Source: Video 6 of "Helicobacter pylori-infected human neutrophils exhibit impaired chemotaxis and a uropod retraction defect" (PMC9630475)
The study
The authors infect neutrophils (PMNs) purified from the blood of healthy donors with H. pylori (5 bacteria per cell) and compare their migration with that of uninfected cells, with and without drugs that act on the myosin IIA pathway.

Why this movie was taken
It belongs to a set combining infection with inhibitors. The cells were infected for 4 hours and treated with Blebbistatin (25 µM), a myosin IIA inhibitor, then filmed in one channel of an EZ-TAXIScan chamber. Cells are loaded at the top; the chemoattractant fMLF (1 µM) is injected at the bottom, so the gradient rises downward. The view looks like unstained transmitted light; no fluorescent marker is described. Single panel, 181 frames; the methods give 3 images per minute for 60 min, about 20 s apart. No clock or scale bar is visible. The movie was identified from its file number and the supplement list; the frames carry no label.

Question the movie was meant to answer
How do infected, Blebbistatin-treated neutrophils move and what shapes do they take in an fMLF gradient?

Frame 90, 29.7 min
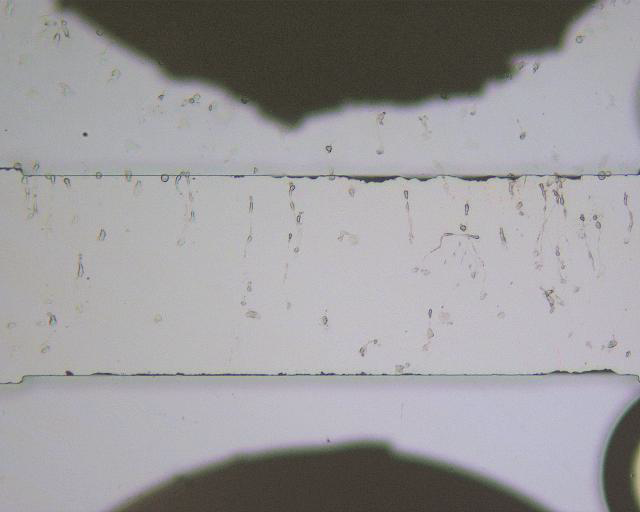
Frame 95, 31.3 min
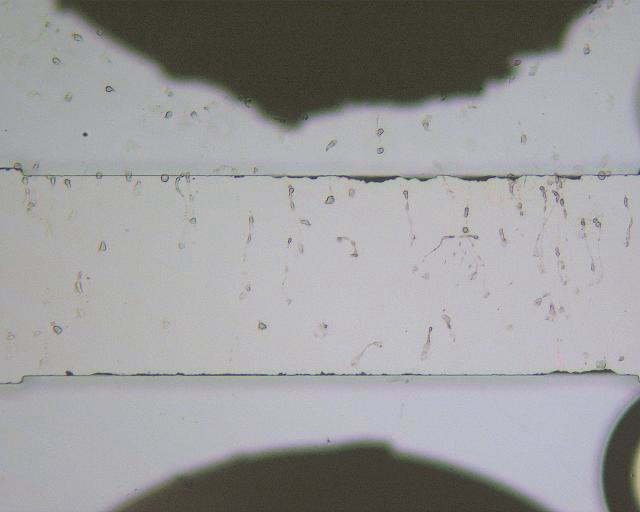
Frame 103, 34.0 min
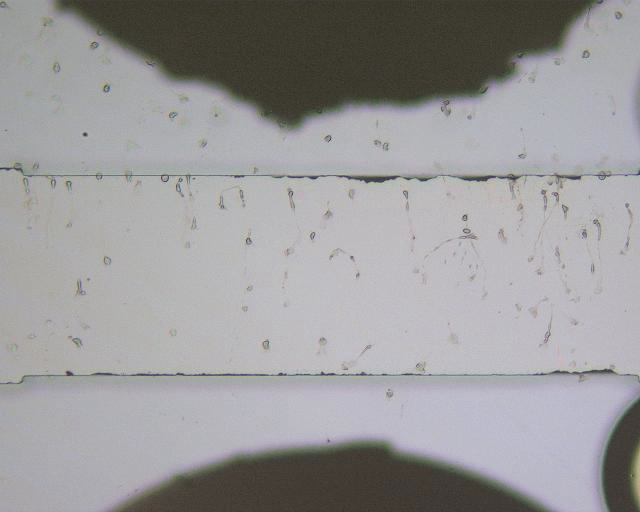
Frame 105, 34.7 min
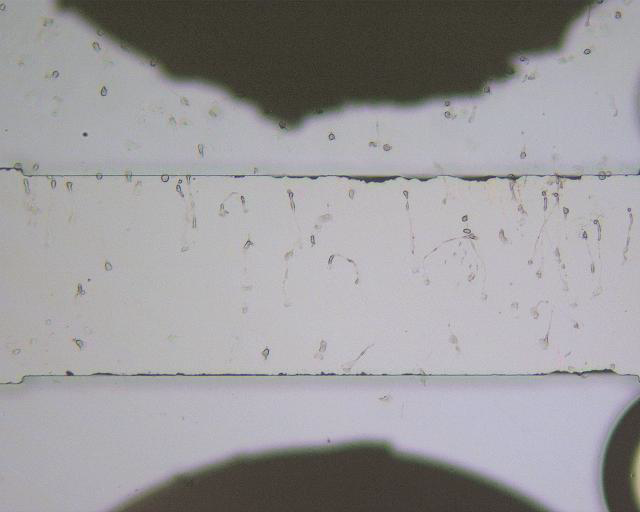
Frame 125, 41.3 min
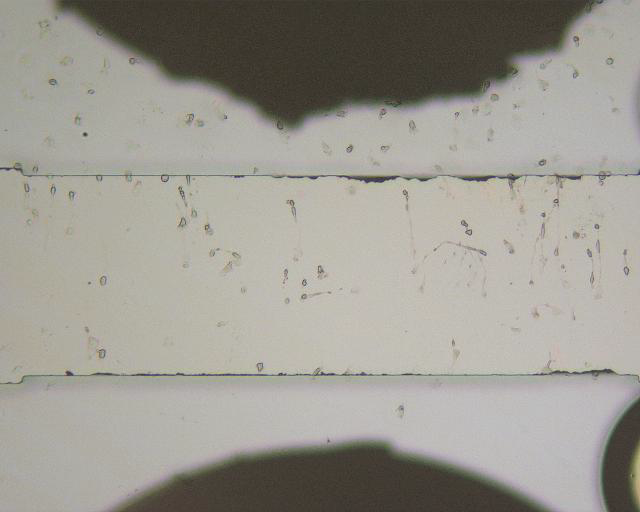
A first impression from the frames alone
A two-limbed neutrophil changes its leading limb and leaves its first front behind. Seen: one compact body opens into an arch, one limb leads as a hook, then the lagging limb advances, draws level with the original front by about 38 min and passes it, while that front gains little and pales. Known: in HL-60 cells a ROCK inhibitor makes the rear more responsive and reversals more frequent (PMC8595366). Inference: front identity stays open when myosin II is weak, and the body at the bend commits to whichever limb wins. This is a side-to-side swap between two fronts facing the same source, not a simple front-rear reversal, and it happens without any imposed change of gradient.

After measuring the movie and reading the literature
A two-fronted neutrophil switches fronts and drops one
One drugged, infected white blood cell grew two competing fronts, followed the slower one past the first, and broke off the first as a small pale piece that sat almost still for about seven minutes and then probably crept toward the attractant for a few minutes before stalling.

What could not be tested comes first: this is unstained transmitted light, so detachment, nucleus and myosin activity are not visible, and the whole sequence was seen in one cell.

The front swap is real. A compact neutrophil crosses the terrace edge and opens into an arch at frames 88-90. Two fronts face the same source. The right leads for about seven minutes, by up to 23 pixels; the left draws level at frames 112-114 (37-38 min) and passes it. No second cell joins and the arch absorbs about as much light as one cell. A pair that entered stuck together remains a small possibility. Drift and duplicated frames are excluded.

The proposed cause is not supported. Of five other movies, one, Video 2 (infected, no inhibitor), shows a clear swap: the left tip leads for frames 72-80, then the cell consolidates into the right limb. The drug is therefore not required; infection is not excluded. One further arch, in untreated Video 1, is ambiguous. Competing fronts with a late loser are published for HL-60 cells at forks. The source paper itself scores fixed Y-27632-treated dumbbell cells with ruffles at both ends, so two-ended cells are not new here. The idea that the body waits at the bend is only partly right: optical density rises in the left limb before it draws level, falls at the crossing, and the bend becomes the tail.

The fate of the loser differs. In Video 2 it is pulled in; here its neck shows gaps from frame 108 and the front remains outside. This fits the retraction defect the paper reports for infection and drug, but one event cannot separate drug, infection and chance.

The first reader stopped early. The pale piece stays nearly still for about seven minutes, almost vanishes at frames 128-133, then moves 27 pixels down-gradient by frame 150 while two specks at the old site stay put. After frame 153 it reverses 7 pixels and dims, near another cell. In a survey, 29 of 85 pale pieces in this movie and 25 of 76 in Video 5 moved down and none up, but attached tips and threads are included, so this does not establish crawling by free pieces. Motile neutrophil cytoplasts are known; making one by losing a front competition was not found in my searches. A nucleus may be present: Fig. 7h shows lobes near both ends of a two-ended cell.

Verdict: observation confirmed, interpretation partly supported. Next test: membrane and nuclear dyes, scoring retraction against severing in drug, vehicle and washout, with and without infection.

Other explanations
1. Two neutrophils that entered stuck together or crossed: no second cell joins f78-112 and OD is one-cell scale, but a doublet needs a nuclear stain to exclude. 0.1.
2. Front still joined by a thread below the optics, only flattened: gaps and separate specks argue against; not excluded. 0.2.
3. Drug-specific swap: the clear swap in undrugged Video 2 counts against. 0.1. Infection-specific: not excluded. 0.2.
4. The piece moving after f133 is not the old front but debris or a neighbour's lamella: a streak at f134 bridges old and new positions and no cell lies nearer than 24 px until after f138; but the signal is faint there and a cell is 13 px away by f150. 0.25.
5. Passive drift or pulling: specks a few px away stay put and the piece changes shape, against flow; pull by an unseen thread is open. 0.15.
6. Attraction to neighbours rather than fMLF: it also moved 7-12 px left, toward other cells. Open.

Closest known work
Nearest, opened (passages): PMC10150694, HL-60 cells at a fork hold two competing fronts, decide late with stretching, the loser retracts; ROCK inhibition raises optogenetic rescue of the retracting edge. Same: competing fronts, late loser. Differs: imposed fork, retraction not severing, cell line. Left as new: a losing front in a primary neutrophil that breaks off and may move on.
PMC9630475 (source, opened): fixed dual-ruffle dumbbell cells under Y-27632; no time course.
PMC8595366 (passages): RhoA/ROCK/myosin II limits rear responsiveness; front-rear reversal, not two fronts.
PMC3808352 (passages): filamin-A-null neutrophils fail to retract the uropod; no lost front there.
PMC13419584 (preprint, passages): motile anuclear neutrophil cytoplasts in lung, citing older chemotactic cytoplasts; origin differs.
PMC11795228 (abstract only): RhoA or Cdc42 depletion gives multiple pseudopods.

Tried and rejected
Arch detector as a rate: too insensitive, many hits are crossing cells. IOD as exact mass: varies 2.5-fold. Pale-piece survey as proof that severed fronts crawl: rejected, cannot separate attached tips and threads; it did recover the target as one track, f108-167, 31 px down. Second arch here (f86-104): first strong limb wins, no swap. Video 1 as a clean replicate: doublet not excluded. Drift, duplicate frames: excluded. Attempt to show steady motion of the piece toward fMLF: failed after f153, when it reversed 7 px.

